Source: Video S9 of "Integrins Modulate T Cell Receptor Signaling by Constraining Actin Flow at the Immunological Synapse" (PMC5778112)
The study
The authors let T cells spread on coated glass or lipid bilayers carrying anti-CD3, which stimulates the T cell receptor, with or without the integrin ligands ICAM-1 or VCAM-1. They film actin at the contact site and test the roles of integrins and of the linker proteins talin and vinculin.

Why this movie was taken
It is a control in the talin and vinculin knockdown experiment. A human Jurkat T cell expressing GFP–actin (green) and an empty shRNA vector is spreading on a glass coverslip coated with anti-CD3 plus VCAM-1, which binds the integrin VLA-4. Spinning disk confocal; each frame is a rendered stack of three planes 0.25 µm apart near the coverslip. Single panel, 36 frames. The methods give one stack every 1–2 s for 4 min, starting at least 3–5 min after adding cells; the exact interval and length of this clip are not stated, and no clock is printed. Playback is 20× real time. Scale bar 10 µm. The frames carry no condition label; identification rests on file order and caption.

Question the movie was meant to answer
How does actin behave across the contact area in a control cell on this surface, and does it move, where, in which direction and how fast?

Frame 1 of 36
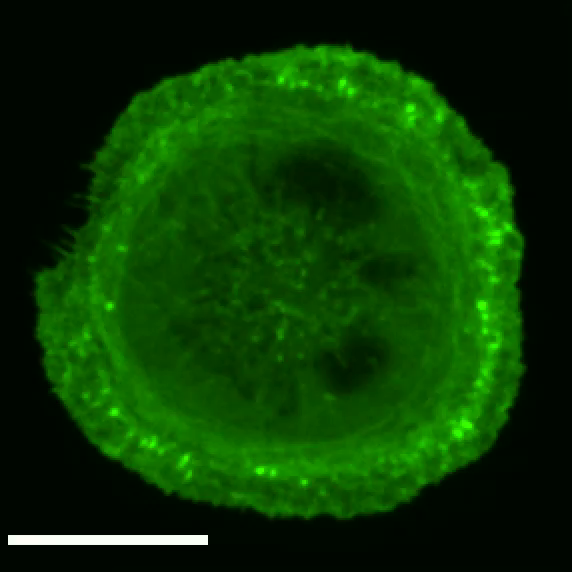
This T cell has locked onto a surface that mimics an antigen-presenting cell: anti-CD3 triggers its T cell receptors, and VCAM-1 engages the integrin VLA-4. In spreading T cells generally, receptor signalling drives Arp2/3-dependent branched actin assembly at the rim. Polymerization against the membrane, helped further in by myosin II contraction, pushes the network toward the centre, where it is taken apart. Talin and vinculin can couple engaged integrins to that flow, acting as a clutch that could slow it. Since this cell carries only an empty shRNA vector, it should set the baseline for how actin moves with both linkers present.

The cell is already well spread, with a nearly round contact about 24 µm across. GFP–actin shows three zones: a dense, ruffled lamellipodium a few micrometres wide, studded with bright foci along its inner part; a lamella of fine filament bundles running parallel to the edge, probably contractile arcs; and an actin-poor centre with scattered puncta and short fibres. Darker patches there may be organelles or membrane lifted off the glass. Along one indented stretch, thin spikes project beyond the lamellipodium, probably filopodia or retraction fibres. A single frame cannot reveal flow; the coming frames must show whether the foci and arcs move inward.

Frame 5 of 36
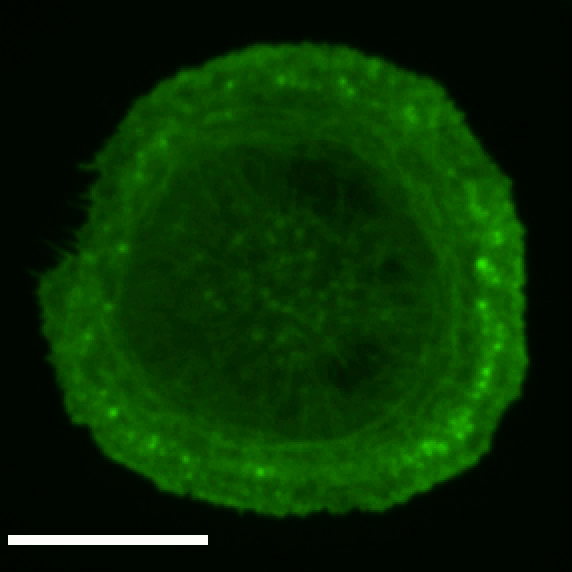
The actin network creeps inward past foci that stay fixed to the glass. Lamellar arcs shift toward the centre by about 0.1 µm over these four steps and the lamellipodial meshwork by about 0.15 µm, in nearly every sector. Assembly at the membrane, helped in the lamella by myosin II, would drive this. Many bright GFP–actin foci along the inner lamellipodium instead hold their positions to within about 0.2 µm. One on the flank opposite the spikes brightens sharply where only a weak spot stood, while a neighbour nearer the edge fades, so their assembly and loss are local. Fixed foci suit actin clamped to the substrate, probably where VLA-4 or T cell receptors engage ligand through linkers such as talin and vinculin, with the rest of the network slipping slowly by.

The edge remodels piecemeal: polymerization outruns the flow in one sector, filling a notch and pushing out by several tenths of a micrometre, while another sector draws back. Central puncta rearrange and the dark patches shrink, as expected if membrane settles or organelles move away. The overall dimming is probably focus or illumination, not actin loss, since rim and centre dim together.

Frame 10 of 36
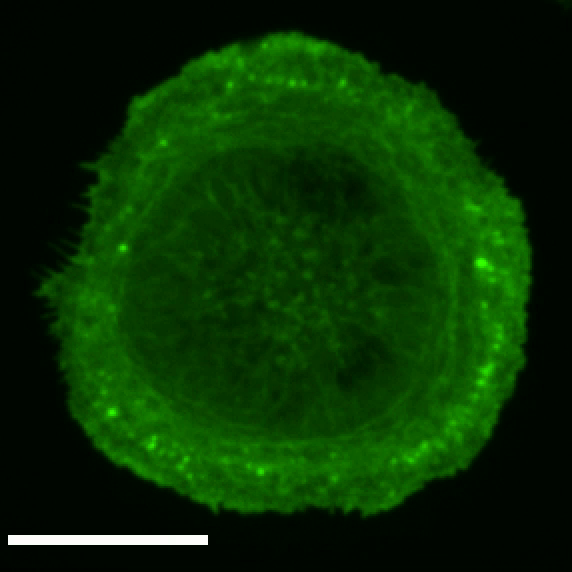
The rim's protrusion machinery is advancing and retreating sector by sector over a network that keeps slipping inward, while the foci behind it stay anchored. In the sector clockwise of the indented, spiky flank, the lamellipodium pushes out by about half a micrometre, mostly in the later frames, so assembly there must outpace the flow. The row of GFP–actin foci at its base stays put and gains members. The neighbouring sector draws back by a similar distance as its own cluster fades, and the actin just inside its edge moves inward fastest, at about 0.07 µm per frame: polymerization there no longer makes good what flow removes. Several other foci hold their positions throughout, supporting attachment to the glass rather than to the moving edge. Their link to VLA-4 remains inferred.

Beside the spiky flank, a bulge withdraws by up to about a micrometre and leaves short projections. These are probably retraction fibres, where adhesions persist as local protrusion falters.

The lamellar arcs continue inward by about 0.1 µm, the same slow pace as before, which fits steady flow or contraction. Fibres sharpen in the centre, though focus recovers at the same time.

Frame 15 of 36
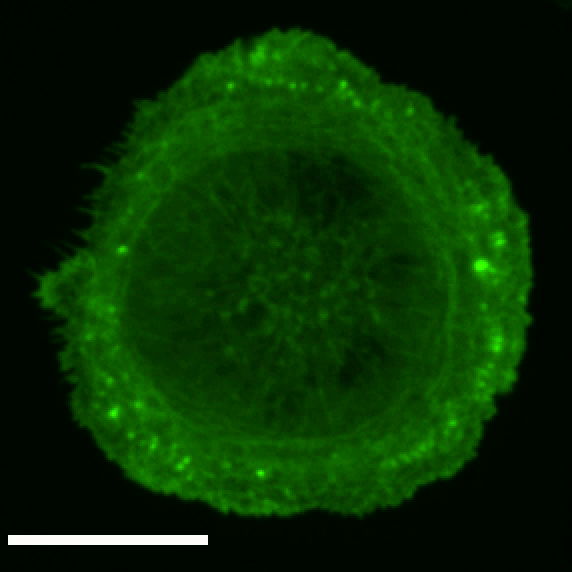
The cell is losing ground along its spiky flank while its brightest foci keep hold of the glass. The lamellipodium next to the spikes withdraws by up to half a micrometre and its smooth margin becomes a fringe of thin projections. Actin inside this margin moves inward at about 0.08 µm per frame, enough to account for much of the retreat, so new assembly at the membrane has probably fallen behind the flow. The longest projection keeps its tip in place while its base recedes, which supports retraction fibres, left where adhesions outlast protrusion, over growing filopodia. Lower on this flank, a small lobe fills in between spikes, probably by local Arp2/3-driven assembly.

Focus turnover is again local: one GFP–actin focus on the withdrawing flank fades without being carried inward, another near the lamella's inner border persists, and one on the opposite flank enlarges as a new neighbour appears beside it. The row behind the most protrusive sector extends into the adjoining one although the edge there recedes, so foci need not depend on local protrusion; adhesion or receptor signalling could sustain them.

The arcs creep inward by another 0.1 µm, slower than the lamellipodial actin on the withdrawing flank.

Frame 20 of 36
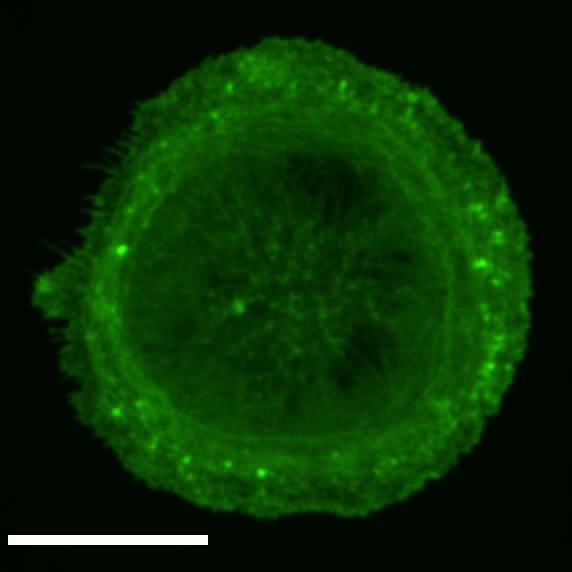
The cell is evening out its margin: the sector that had been pushing out most now gives up about half a micrometre at its tip, while the shallow notch clockwise of it fills by a few tenths. Arp2/3-driven assembly has probably weakened in one sector and picked up in its neighbour. As the protrusive sector retreats, several foci in the row at its base weaken midway through the interval without being carried inward, and the bright cluster near its tip spreads into a diffuse patch; a brief focus change at the same moment may exaggerate the loss. Other foci in and beside the row persist at the same spots, so some foci may need protrusion while others do not. On the spiky flank, the lobe gathers dense actin at its tip and extends by about 0.2 µm, so assembly there is now concentrated at one point.

Elsewhere, the focus at the lamella's inner border on the spiky side brightens in place, and a large one on the opposite flank shrinks. Around these fixed points the lamellar arcs move in by about 0.1 µm and the lamellipodial actin by nearly 0.2 µm, so the network is still slipping past its anchored spots.

A compact actin spot appears abruptly in the centre and is still there at the end of the interval. It could be local assembly or actin around a vesicle, but it follows the focus change, so it may simply have entered the imaged depth.

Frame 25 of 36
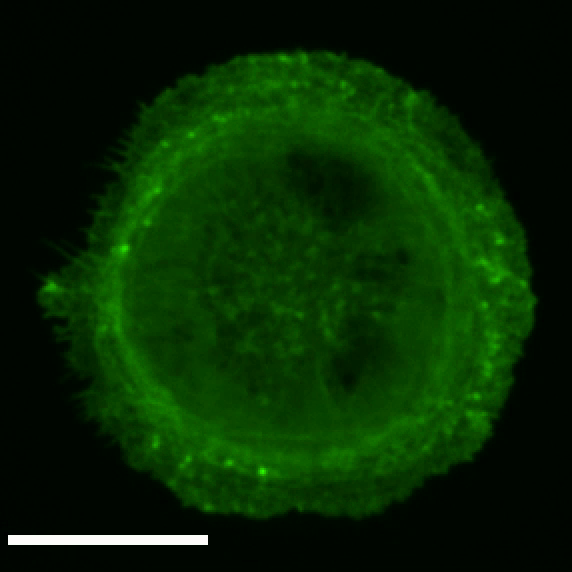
The cell is withdrawing much of its margin and thinning its lamellipodium while the lamellar actin beside it packs more tightly. GFP–actin in the outer two micrometres falls by nearly a fifth relative to the centre, which uniform bleaching would not produce; branched assembly at the rim is probably waning, though a focus change may contribute. The formerly most protrusive sector keeps retreating, by about another half micrometre at its tip; its diffuse actin patch disperses, leaving arc-like bands parallel to the edge. Branched lamellipodial actin may be dismantled or reorganized into bundles there.

Along the spiky flank and the margin counterclockwise of it, the edge gives up about 0.3 µm and fringes further. The adjacent arc band narrows and brightens because its outer side moves in by about 0.3 µm, faster than its inner arcs, which move by about 0.2 µm. Faster flow outside than inside piles actin up, perhaps with help from myosin II contraction.

Foci still turn over in place: one near the spikes fades by mid-interval, while others nearby persist. On the opposite flank, a bright focus gives way to a short strand directed toward the edge, which advances slightly.

The central spot disperses within a few frames. Its loss and the replacement of central fibres by puncta may partly reflect a focal shift.

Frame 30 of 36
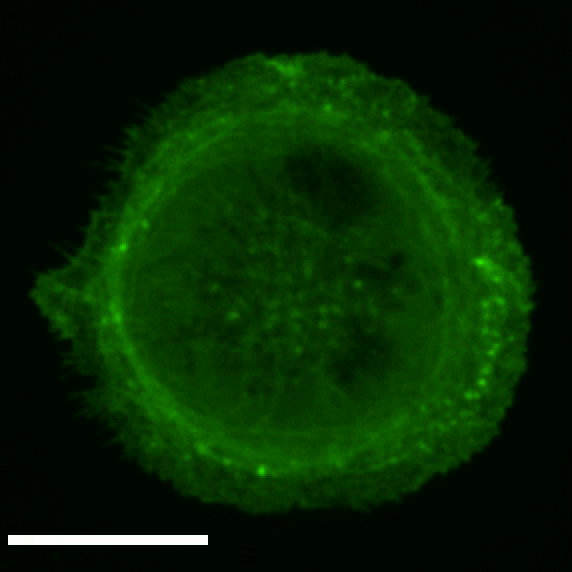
The cell restarts protrusion at the lobe on its spiky flank while it loses ground over much of the remaining rim. The lobe widens into a triangular sheet and its tip advances by roughly 0.3 µm; its concentrated actin spot spreads into a finer network. This fits branched, probably Arp2/3-driven assembly filling in between spikes, so the flank was not committed to withdrawal. The lamella directly behind the lobe is the one stretch that barely moves inward, as if better gripped there.

Elsewhere, one sector beyond the opposite flank pushes out by about 0.2 µm, but the margin clockwise of it draws back by 0.3–0.5 µm, so the contact loses about 2% of its area. Over most of the circumference the lamellipodial actin now slides inward at about 0.05 µm per frame and the arcs at about 0.03, both slightly faster than in the opening frames. That fits an anchorage that is loosening, although stronger pulling would look the same.

Foci diverge. Beneath the lamellipodium clockwise of the opposite flank, one bright focus keeps its position on the glass, whereas neighbours toward the spiky flank fade where they stand. On the opposite flank, the row persists, and the strand seen earlier becomes brightest at its inner end. Different lifetimes side by side suggest local control of attachment or assembly.

Central puncta become sparser and coarser, though slight focus change could contribute.

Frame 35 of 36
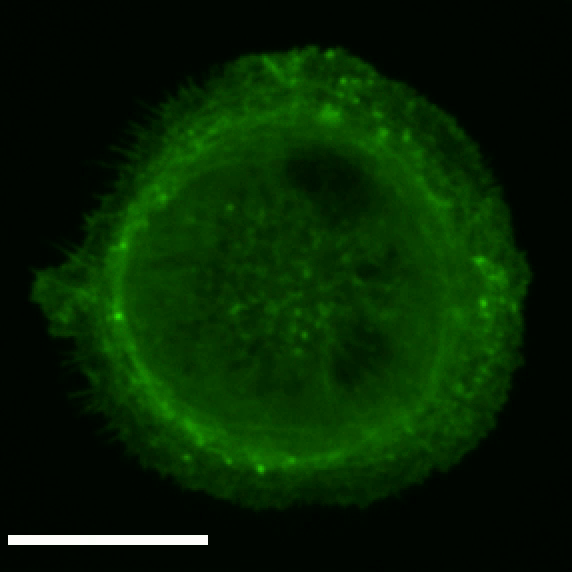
The control cell is dismantling one set of actin foci while building another, as its lamellipodium thins and slides inward. On the flank opposite the spikes, the clockwise part of the row weakens focus by focus; several fade in place toward diffuse actin and are barely visible by the end, while foci nearer the other end of the row persist. The edge beside the fading part draws back by about 0.3 µm, so lost protrusion and lost foci again coincide, though neither is shown to cause the other. In the sector between the two flanks, clockwise from the spikes, foci strengthen and the edge at its near end pushes out by roughly 0.3 µm. Not all of these are fixed: some drift inward by about 0.2 µm over the interval, while one older focus among them stays exactly where it was. Drifting foci are probably carried by the network, and fixed ones probably tied to the glass.

The lobe on the spiky flank stops extending at its tip but broadens and blunts, as branched assembly probably fills its side. Nearby, the margin becomes more fringed.

The arcs move inward by about another 0.1 µm and the lamellipodial actin by about 0.2 µm, while the rim dims further relative to the centre. Weaker assembly at the membrane with flow still running would give both the dimming and the shrinking edge.

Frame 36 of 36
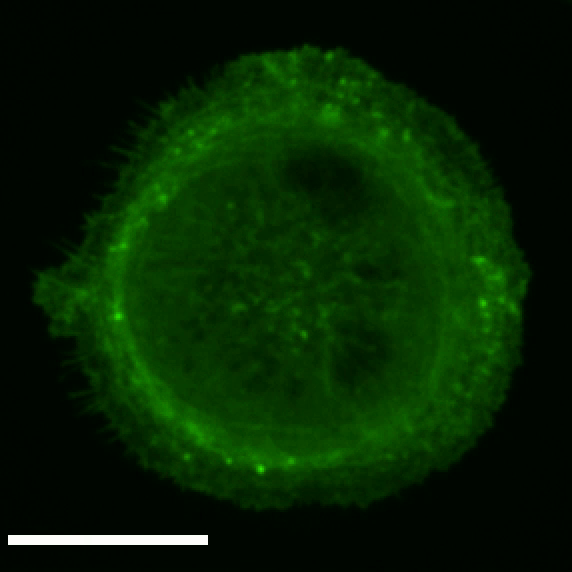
The cell holds its footprint and its anchored actin over this single step. Along the lamella's outer border, GFP–actin foci stay where they were on the glass, and the lobe and fringe on the spiky flank are essentially unchanged. Foci clockwise of the spikes look crisper without a clear shift, so I would not call that new assembly. Many central puncta persist while the fine fibres between them rearrange, which is either turnover of a sparse network or a slight change in focus. One step is too short to see flow by eye, since the network advances only a few hundredths of a micrometre per frame.

Across the movie, this control cell remodels its edge sector by sector and loses about a tenth of its contact area. Its brightest foci mostly appear and fade in place, while the rest of the actin flows slowly inward: arcs by roughly 0.6–1.2 µm in all, lamellipodial features by up to two micrometres or more. That fits VLA-4 bound to VCAM-1 slowing actin flow rather than stopping it, probably through talin and vinculin. This movie alone cannot test that: it needs the knockdown cells and a surface without VCAM-1.

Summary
This Jurkat T cell holds a stimulating surface through its T cell receptors and, as designed, VLA-4 on VCAM-1. Actin assembly at the rim supports protrusion, while lamellar bundles, probably contractile, enclose a sparse centre. No clock is printed and the interval is not stated, so I give times as frames.

The cell starts well spread (about 24 µm) and loses about a tenth of its contact area, mostly after frame 20. Throughout, the actin network slides slowly inward past foci fixed to the glass. To frame 10, one sector advances about half a micrometre; from frames 10 to 25 it gives that up, several foci at its base fade, and the spiky flank withdraws into a fringe. A small lobe fills between spikes, extends by frame 30, then blunts. From about frame 20 the lamellipodium also thins: its actin, relative to the centre, falls by about a quarter between frames 20 and 36, while lamellar actin toward the spiky flank condenses into a narrower band. Central puncta and fibres keep changing, partly with focus.

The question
Answered, except for speed in real time. Actin moves toward the centre from all sides. It is fastest in the lamellipodium, about 0.03–0.05 µm per frame and up to about 0.13 in retreating sectors, and slower in the lamellar arcs, about 0.02–0.03 µm per frame, which travel 0.6–1.2 µm inward over the clip. One feature leaves the edge near frame 6, moves in at about 0.13 µm per frame and slows to about 0.04 in the lamella. The centre shows no coherent flow. If frames are 1–2 s apart, as the methods give, the typical lamellipodial value of 0.034 µm per frame is about 0.02–0.03 µm/s. Flow through the lamellipodium and arcs at distinct rates is known from other Jurkat work (PMC5560663).

Many bright foci do not share this motion: several hold position within about 0.2 µm almost throughout. Of the spots that could be followed for at least nine frames, about two-fifths stay put and over a quarter drift inward.

Frame for frame, the matched control without VCAM-1 (Video S8) flows about four times faster (0.14 µm) and the talin-suppressed cell (S10) about three times faster (0.10 µm); the vinculin-suppressed cell (S11) is similar to this one (0.03 µm). These are one cell each, and unequal frame intervals could change the ranking.

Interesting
1. Fixed foci sit in a moving network. They may be integrin adhesions that drag on the flow. WASP-dependent actin foci at T cell receptor microclusters are an alternative, but one study did not detect those in Jurkat cells on anti-CD3 and ICAM-1 bilayers (PMC4355629). I am confident of the fixed positions, not the identity. Imaging VLA-4, talin, vinculin and receptor together, and blocking Arp2/3 or WASP, would separate these.

2. The rim thins and retreats after frame 20 while flow continues and slightly quickens. Weaker assembly alone would shrink the edge and dim the rim; lost anchorage would also speed the flow. Where the lamellipodium moves faster than the arcs, actin piles into the narrowing band. The trend is clear; the cause is a guess, and focus may contribute to the dimming. Myosin imaging with blebbistatin, and integrin blocking during the movie, would test it.

3. The spiky flank grows a webbed lobe (frames 10–30) while the margin beside it withdraws, and the lamella behind the lobe hardly flows in frames 25–30. Spikes may be retraction fibres whose adhesions provide a scaffold for new branched assembly. I am fairly sure of the infilling, less of the mechanism. A membrane marker, Arp2/3 imaging and CK-666 would test it.

